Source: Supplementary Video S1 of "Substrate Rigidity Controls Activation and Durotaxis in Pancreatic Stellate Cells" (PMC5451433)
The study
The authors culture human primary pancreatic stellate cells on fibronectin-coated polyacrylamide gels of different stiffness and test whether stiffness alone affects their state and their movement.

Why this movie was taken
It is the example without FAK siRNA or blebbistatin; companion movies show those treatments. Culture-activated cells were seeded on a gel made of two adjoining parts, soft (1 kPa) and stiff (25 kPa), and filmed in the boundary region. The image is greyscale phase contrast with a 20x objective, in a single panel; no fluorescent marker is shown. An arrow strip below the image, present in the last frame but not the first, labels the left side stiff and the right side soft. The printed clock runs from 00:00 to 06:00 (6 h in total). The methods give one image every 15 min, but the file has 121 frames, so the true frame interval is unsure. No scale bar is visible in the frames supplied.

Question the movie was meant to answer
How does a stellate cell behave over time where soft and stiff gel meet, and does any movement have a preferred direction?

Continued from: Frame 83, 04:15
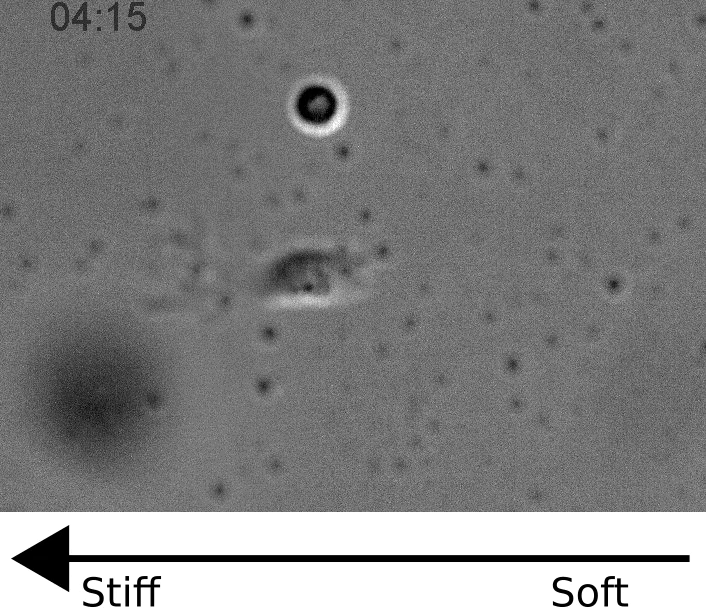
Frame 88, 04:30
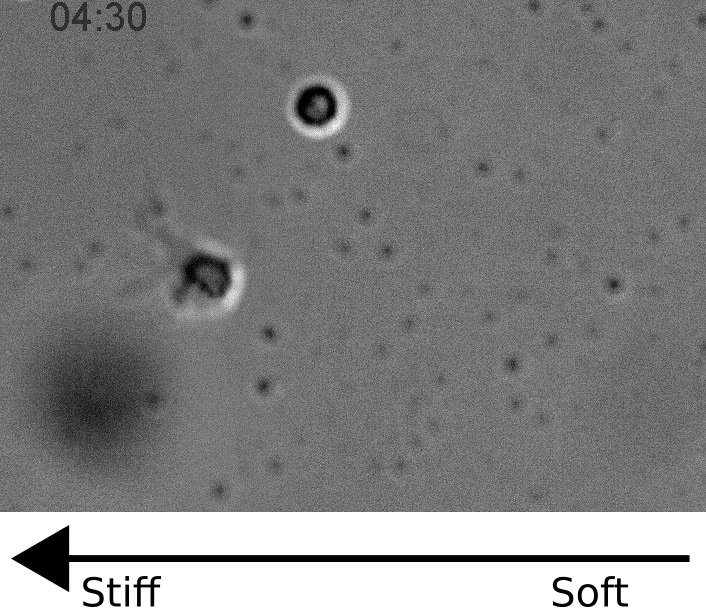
The stellate cell has fully released its rear and snapped its body into the stiff-facing front, the largest single advance so far. The body moved by about one former body length, past mostly stationary specks, while the front reaches only slightly farther than the faint lamella did at 04:15. The front therefore held as an anchor, and myosin II contraction, perhaps with elastic recoil of the stretched cell, probably pulled the body up to it.

The tail is gone. The speck beside it shifted slightly away from the cell, which may be gel relaxing as rear traction ended. The body is now compact, strongly haloed and so probably thick, with two thin arms splayed ahead. One arm reaches a speck that moved slightly toward the cell while its neighbours did not, fitting local traction or capture. The broad lamella inferred earlier has narrowed to these arms, or was partly their faint margins, so it is weak evidence for firmer gel. Rounding before division or partial detachment remains possible. The other rounded body barely moved.

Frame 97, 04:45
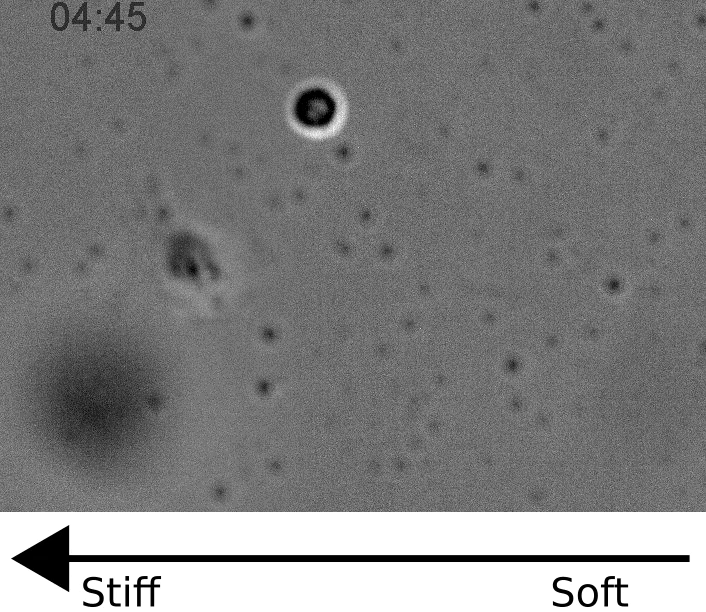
The stellate cell is flattening again after its snap forward, which makes rounding for division or progressive detachment at 04:30 less likely. The body has lost most of its halo and dense rim, while nearby specks stayed sharp. Dark streaks now cross it, perhaps folds, granules or actomyosin bundles, and a faint margin surrounds its soft-facing side, probably thin respreading cytoplasm or remnants of the old rear.

The body moved a short way toward stiff and about as far across the axis, following the arm that touched a speck. That speck moved toward the cell well beyond the slight shift of its neighbours, supporting continued local pull or capture. Both arms have largely disappeared, so the cell's visible reach toward stiff has shortened even as its body advanced. Myosin II probably drew the cell toward the better-held arm while the other let go, but the new front is not yet clear. The rounded body remains unspread.

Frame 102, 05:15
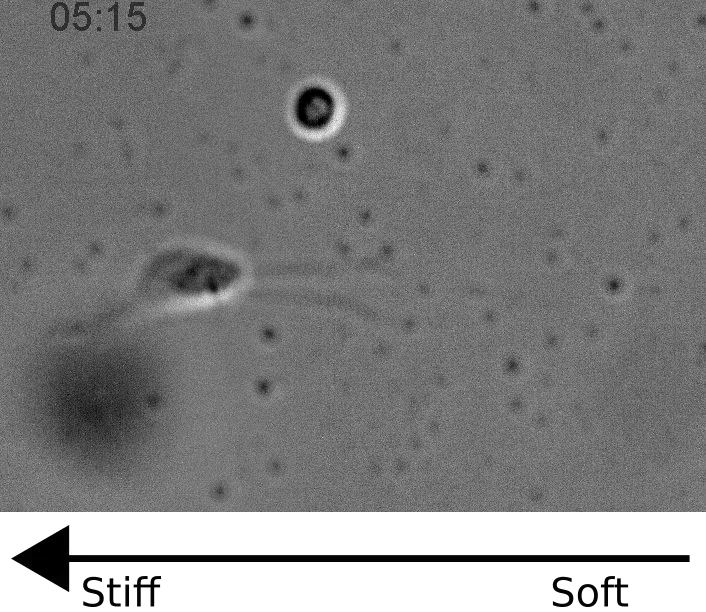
The stellate cell is abandoning one front, building another, and re-anchoring behind itself, so it stretches along the stiffness axis without net advance. By 05:00 a thin process ran mainly across the axis past the tugged speck, while faint lines appeared on the soft-facing side. By 05:15 that process had gone and a long, tapering one had formed obliquely toward stiff. The nearby speck moved back from the cell by only about a third of its displacement and remains off its original place. Some gel recoil as local traction ended is likely, but the rest suggests that the speck was dragged loose or that the gel is still pulled.

The soft-facing lines lengthened into two long, diverging strands, either a newly spread rear extension or thin retained fibres pulled taut. Complete rear release at 04:30 was therefore not lasting, and may have been overstated.

The body has elongated and gained a bright flank, while its rear edge and dense spot shifted toward soft. Myosin II tension between both ends probably stretches it, recalling the pauses before earlier advances. The rounded body remains unspread.

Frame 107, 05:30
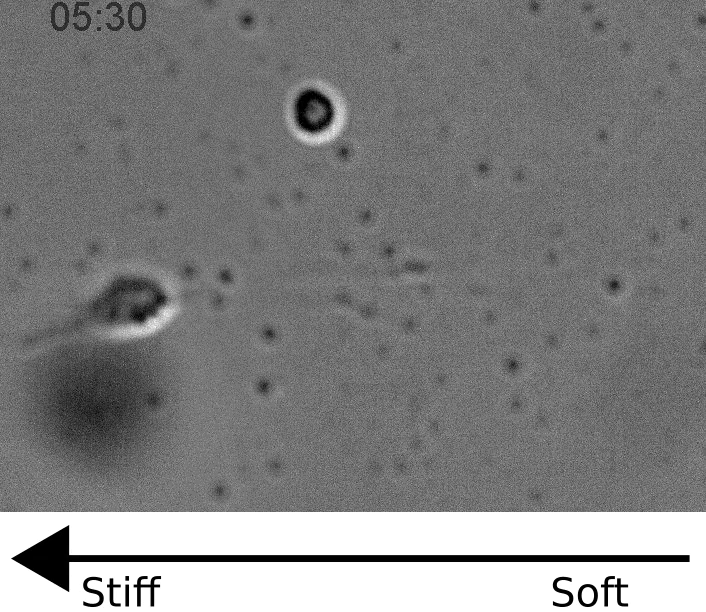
The stellate cell has released its renewed rear hold and pulled its body along the new stiff-facing process, its third stretch-and-release episode. The rear moved toward stiff by roughly three-quarters of the former body length, while the process tip advanced much less, so a held front again probably served as the anchor for myosin II contraction. The body followed this process obliquely, carrying the dense spot, and became shorter and more compact. Two specks it had covered lie exposed behind it, beside a dense dot not seen there before the cell arrived.

Both long soft-facing strands have nearly vanished, so they held only briefly. A short, dark segment now lies beyond where one strand ended in a similar smudge, and two smaller ones lie along the course of the other strand, while nearby specks barely moved. All three are new on ground that was bare after the cell first passed, so they are probably remnants shed as the strands broke or retracted, although loose particles carried on the strands remain possible.

The repeated outcome strengthens persistence toward stiff, but the oblique path suggests that adhesion of the chosen process sets each step's heading. The rounded body shifted slightly across the axis, still unspread.

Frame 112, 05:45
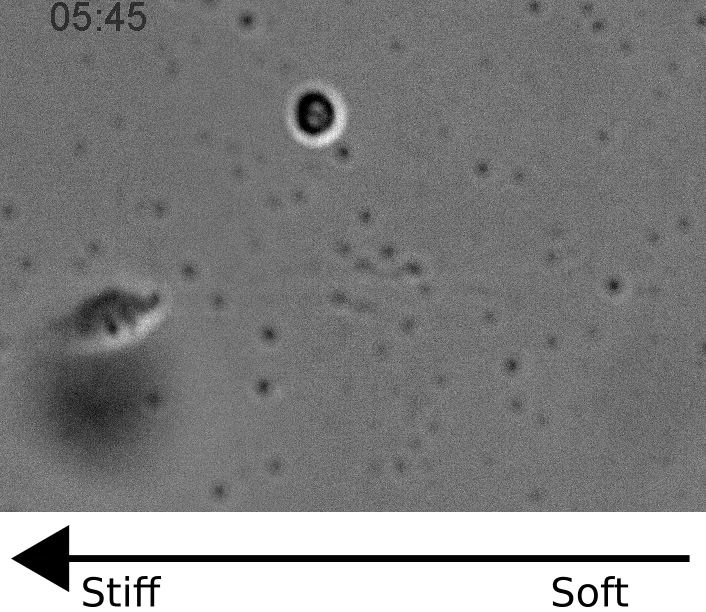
The stellate cell has drawn its body into the base of its leading process and is flattening again. Most of the body moved toward stiff and slightly across the axis, roughly along the line of that process, while the rear edge advanced much less and keeps a small hooked projection. The long process is no longer visible; a broad, faint, tapering end lies short of its old tip. The process was probably partly absorbed by the advancing body and partly retracted, although a thin remnant could be hidden by the adjacent diffuse shadow.

The weaker halo and dark internal streaks suggest respreading, as after the snap at 04:45. Myosin II pull, then adhesion turnover before a new front forms, would explain this pause-like state. The dense dot left just behind the cell vanished while its neighbours stayed put, so it was probably loose material. Farther back, the dark segment became more compact and another appeared along the same strand's course, as if a strand remnant were beading up. The rounded body remains unspread.

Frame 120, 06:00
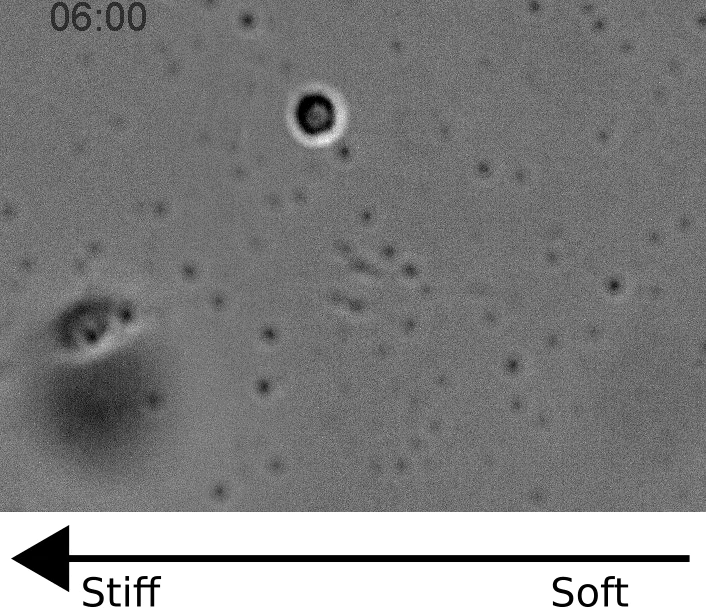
The stellate cell ends the film by drawing in its rear while its front stays put. The soft-facing end and its hooked projection moved toward stiff by about a quarter of the body length, leaving a dense granule and a short, faint tail. The tapered front became blunt without advancing. The dense spot moved toward stiff and somewhat across the axis, so the body is compacting forward, probably through myosin II pull and rear release. A pale interior within a curved dark band may be the nucleus.

Far behind the cell, the small dark segments reshaped and some shifted slightly toward stiff, while the original specks around them kept their places. They are probably loosely held remnants of the strands rather than parts of the gel surface, so their movement says little about traction.

Over six hours, the cell moved from the soft side well into the stiff side through repeated extension, stalling and rear release, while the unspread body stayed near its starting position. This fits durotaxis, but one cell, an unseen junction and no uniform-gel comparison cannot exclude persistent random migration.

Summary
Stellate cells probably move by extending actin-rich processes, holding fibronectin through integrin adhesions, pulling with myosin II and releasing the rear. None of these molecules is visible here. From 00:00 to 02:15, one cell on the soft side changed from a faint, spread patch to a multipolar shape (01:30), extended a forked stiff-facing front (02:00), then collapsed with little net advance. It first moved as a whole toward stiff at 02:30, then stretched into a spindle and slipped back (03:00–03:15). After stretching again at 03:45, it released its rear and made its largest advances at 04:15–04:30, ending compact and thick. It respread, stretched at 05:15, and advanced again at 05:30, partly obliquely. By 06:00 it lay compacted deep in the stiff side. Migration was therefore episodic: the cell lengthened, let go behind and gathered toward a front that often, but not always, held. One rounded body stayed unspread near its starting place; another vanished at 01:15.

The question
The movie answers this partly. The cell repeatedly stretches, stalls, partly reverses and advances, and its net movement is clearly from soft toward stiff, covering roughly 60% of the field width. Comparing 01:30, 03:15, 04:30 and 06:00 shows this; 02:30 and 04:15–04:30 show the main forward steps. Processes also formed toward soft or across the axis, so the preference lies in the net outcome rather than in every protrusion. Specks away from the cell stayed in place, which excludes stage drift. The result fits durotaxis, but one cell, an unseen junction and no uniform-gel comparison cannot exclude persistent random migration. This movie alone cannot show whether FAK or myosin II is required. In the companion films, the FAK-siRNA cell and the blebbistatin-treated cell each end within about half a body length of their start, but that is one cell per treatment.

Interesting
First, the cell stretched before rear release and advance in several episodes, suggesting stick-slip migration. A speck beside the rear was displaced as the cell stretched at 02:00 and sprang back at release (02:15), and another by the tail largely did so at 04:30, which fits traction on the gel. I am fairly confident of the pattern, less so of its cause. Faster imaging with traction force microscopy and labelled paxillin could show whether force peaks before rear adhesions fail.

Second, the cell made little progress for two hours, then moved fastest through mid-field, covering about half its net distance between 03:45 and 04:30. It may have sensed the junction, or simply released stored tension there. In other work, stellate cells migrated faster on stiffer gel (PMC12136172) and fibroblasts moved rapidly while crossing an elasticity boundary (PMC10739161). The speed change is clear; the link to stiffness here is speculative. Fluorescent labelling of one gel, stiffness mapping by atomic force microscopy and tracking of many cells, with uniform-gel controls, would test it.

Third, small dark segments appeared at 05:30–05:45 on ground that had been bare, along the courses of the two soft-facing strands seen at 05:15. They are probably strand remnants, though loose particles are possible. Vesicles called migrasomes form on retraction fibres in other migrating cells (PMC11473597), but nothing here identifies them. Membrane dye, tetraspanin-4 labelling and electron microscopy could do so.

